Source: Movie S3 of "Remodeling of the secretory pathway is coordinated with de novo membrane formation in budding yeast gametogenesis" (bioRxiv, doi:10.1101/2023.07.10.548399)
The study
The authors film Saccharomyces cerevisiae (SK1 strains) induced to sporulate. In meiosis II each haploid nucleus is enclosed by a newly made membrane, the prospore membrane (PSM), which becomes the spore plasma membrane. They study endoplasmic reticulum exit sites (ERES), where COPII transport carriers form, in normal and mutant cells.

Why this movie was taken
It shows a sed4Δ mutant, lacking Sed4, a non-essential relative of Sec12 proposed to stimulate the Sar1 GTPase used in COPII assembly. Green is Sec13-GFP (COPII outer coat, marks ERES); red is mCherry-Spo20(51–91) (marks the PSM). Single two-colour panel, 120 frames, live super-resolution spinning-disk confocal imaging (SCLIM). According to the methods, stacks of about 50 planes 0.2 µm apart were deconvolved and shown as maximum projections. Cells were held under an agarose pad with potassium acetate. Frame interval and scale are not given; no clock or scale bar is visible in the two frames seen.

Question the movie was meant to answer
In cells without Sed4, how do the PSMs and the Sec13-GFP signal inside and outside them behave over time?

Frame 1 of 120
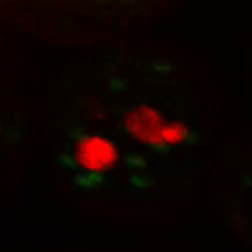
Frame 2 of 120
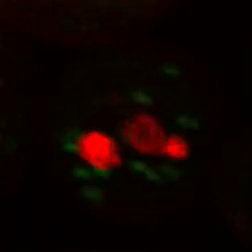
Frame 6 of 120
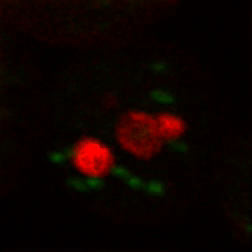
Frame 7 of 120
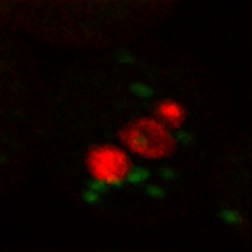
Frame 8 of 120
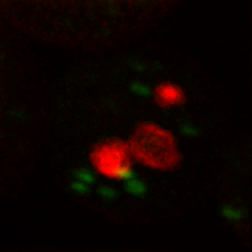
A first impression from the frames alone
Exit sites may coarsen toward one dominant Sec13 focus per ER compartment. Seen: about ten modest puncta at frame 1 become fewer, brighter bodies through a lobed cluster (18), a bright pair (20-24), a band that compacts (31-38), and two foci in the dim PSM that approach and become one (55-69). At the end there is one strong focus inside the dim PSM, one strong focus outside, and only a trace in the other large PSM. Known: exit sites in yeast can form de novo and fuse, so number reflects a balance. Inference: without Sed4, nucleation or splitting is weak relative to joining, so each topologically separate stretch of ER drifts toward a single site. That would explain both the low internal number and the near-equal final brightness inside and outside, which the idea of poor internal assembly alone does not.

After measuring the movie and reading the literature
Protein-exit sites dwindle to two bright spots
In one spore-forming yeast cell lacking Sed4, about ten spots where proteins leave the endoplasmic reticulum dwindle to two bright ones, but one cell of a different mutant that still has Sed4 shows a similar decline, so the loss of Sed4 need not be the cause.

What cannot be tested comes first: there are no unprojected stacks, ER-compartment marker or second sed4Δ movie, so joining in depth, separate ER compartments and the role of Sed4 remain untested. Each genotype is one filmed cell.

During sporulation, yeast cells lose many of the sites where COPII carriers leave the ER, then rebuild them inside new spore membranes (PSMs). The first reader saw sites in a sed4Δ cell coarsen toward one bright focus per ER compartment, and suggested that without Sed4 joining outruns nucleation and splitting.

The decline in number is real in this cell: 9.5 to 2.7 foci, or 9.9 to 2.1 when the threshold follows each frame's peak. At a stricter threshold the trend is weaker, and the effective number dips, rebounds and falls again.

Of 5 apparent joinings, 1 lasts. In the dim PSM two foci of 11.0k and 7.3k become one of about 20k at frame 68, which stays single to frame 120 while the cell turns. Three others are followed by separate objects, as projection overlap would give, and one cannot be judged. Nor is signal simply gathered into survivors: total focal signal falls about 58%, part of which may be bleaching. In the dim PSM signal roughly doubles before the joining. The other large PSM ends with only a trace, so 'one dominant focus' fits one of two large PSMs and the outside.

In gip1Δ, where SED4 is present, foci fall from about 15 to 4 and brighten, mostly outside PSMs by eye. External decline therefore does not require Sed4 loss, although gip1Δ is itself an exit-site mutant. In wild type the number rises at the looser threshold and only weakly at the stricter one. What might be specific to sed4Δ is failure of sites to multiply inside a PSM. Fig. 7C leans that way, but wild-type stills include PSMs with one or two foci.

The paper reports collapse and brightening of sites in normal meiosis, says site number reflects fusion and fission in mitosis, and shows this movie as a montage with PSM signal plotted. I found no count of foci per sed4Δ PSM or of joinings. PMC10184828 found that sites persist without Sed4; fusion into few large bodies is known for Sec bodies (PMC10112967).

The dwindling is seen; the per-compartment coarsening rule is not supported; one lasting joining in one PSM is a new case of a known kind.

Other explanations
(a) Sed4 loss weakens nucleation or splitting against joining in every ER compartment (first reader): about 0.1. For: 1 lasting joining; one focus in the upper PSM. Against: decline with SED4 present (1 gip1Δ cell); focal signal not conserved; the lower PSM keeps only a trace; Fig. 7C sed4Δ shows, by eye, roughly ten outside foci over about three cells. Missing tests: ER-compartment marker, joining and splitting rates in unprojected stacks, late Sed4 re-supply; none can be run on these files.
(b) Sed4 loss limits site number only inside the PSM: about 0.15. For: several foci per wild-type PSM late in Movie S1 by eye; in Fig. 7C PSMs have about one dot without SED4 and often several with it. Against: 1 tracked PSM; wild-type stills include PSMs with one or two dots; the wild-type rise is weak at the stricter threshold.
(c) Bleaching, focus or threshold loss as the main cause: about 0.15. For: focal green falls about 58%, total red about 40%; trend weaker at 30% threshold. Against: peak-scaled counts fall; dim-PSM signal doubles mid-movie. No clean bleaching control exists.
(d) Sec-body-like droplet fusion under starvation: not separable from the best explanation. For: potassium acetate medium, slower Sec13 exchange in meiosis. Against: exchange persists; no Sec16 or droplet test in sed4Δ.

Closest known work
Nearest: PMC10184828 (opened, passages): Sed4 brings Sec16 to exit sites in growing S. cerevisiae; in sed4Δ Sec16 is partly cytosolic but sites persist. Same: gene, site persistence. Differs: no sporulation; no one-focus outcome in passages read.
PMC10112967 (opened, passages): in stressed mammalian cells exit-site components join by fusion into fewer, larger Sec bodies; Drosophila forms one to five per cell. Same: fewer, larger foci by fusion. Differs: organism, marker, no Sed4.
PMC5810278 (opened, passages): review, background only.
PMC3275590, PMC5047700, PMC11959615 (search abstracts only): none describes this in the abstract. Exit-site fusion and de novo formation in budding yeasts is established knowledge; the original Pichia study was not found by search.
What is left as new: one lasting joining inside one sed4Δ PSM, and a single-focus end state there.

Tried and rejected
Fixed threshold as the only evidence: replaced by two peak-scaled thresholds and effective number. Cell-edge and neighbour haze as bleaching control: rejected, it drifts both ways. The fading outside focus (13.2k at frame 36, 7.4k at 46, 5.0k at 47) as proof of dissolution: rejected, because at 48 it disappears beside the bright body, which rises from 23.2k to 31.3k, so joining or overlap is possible; this also counts for the first reader. Absolute brightness between movies: rejected, display scaling, interval and pixel size differ. Foci per PSM were not measured with masks in any movie; PSM placement is by eye.

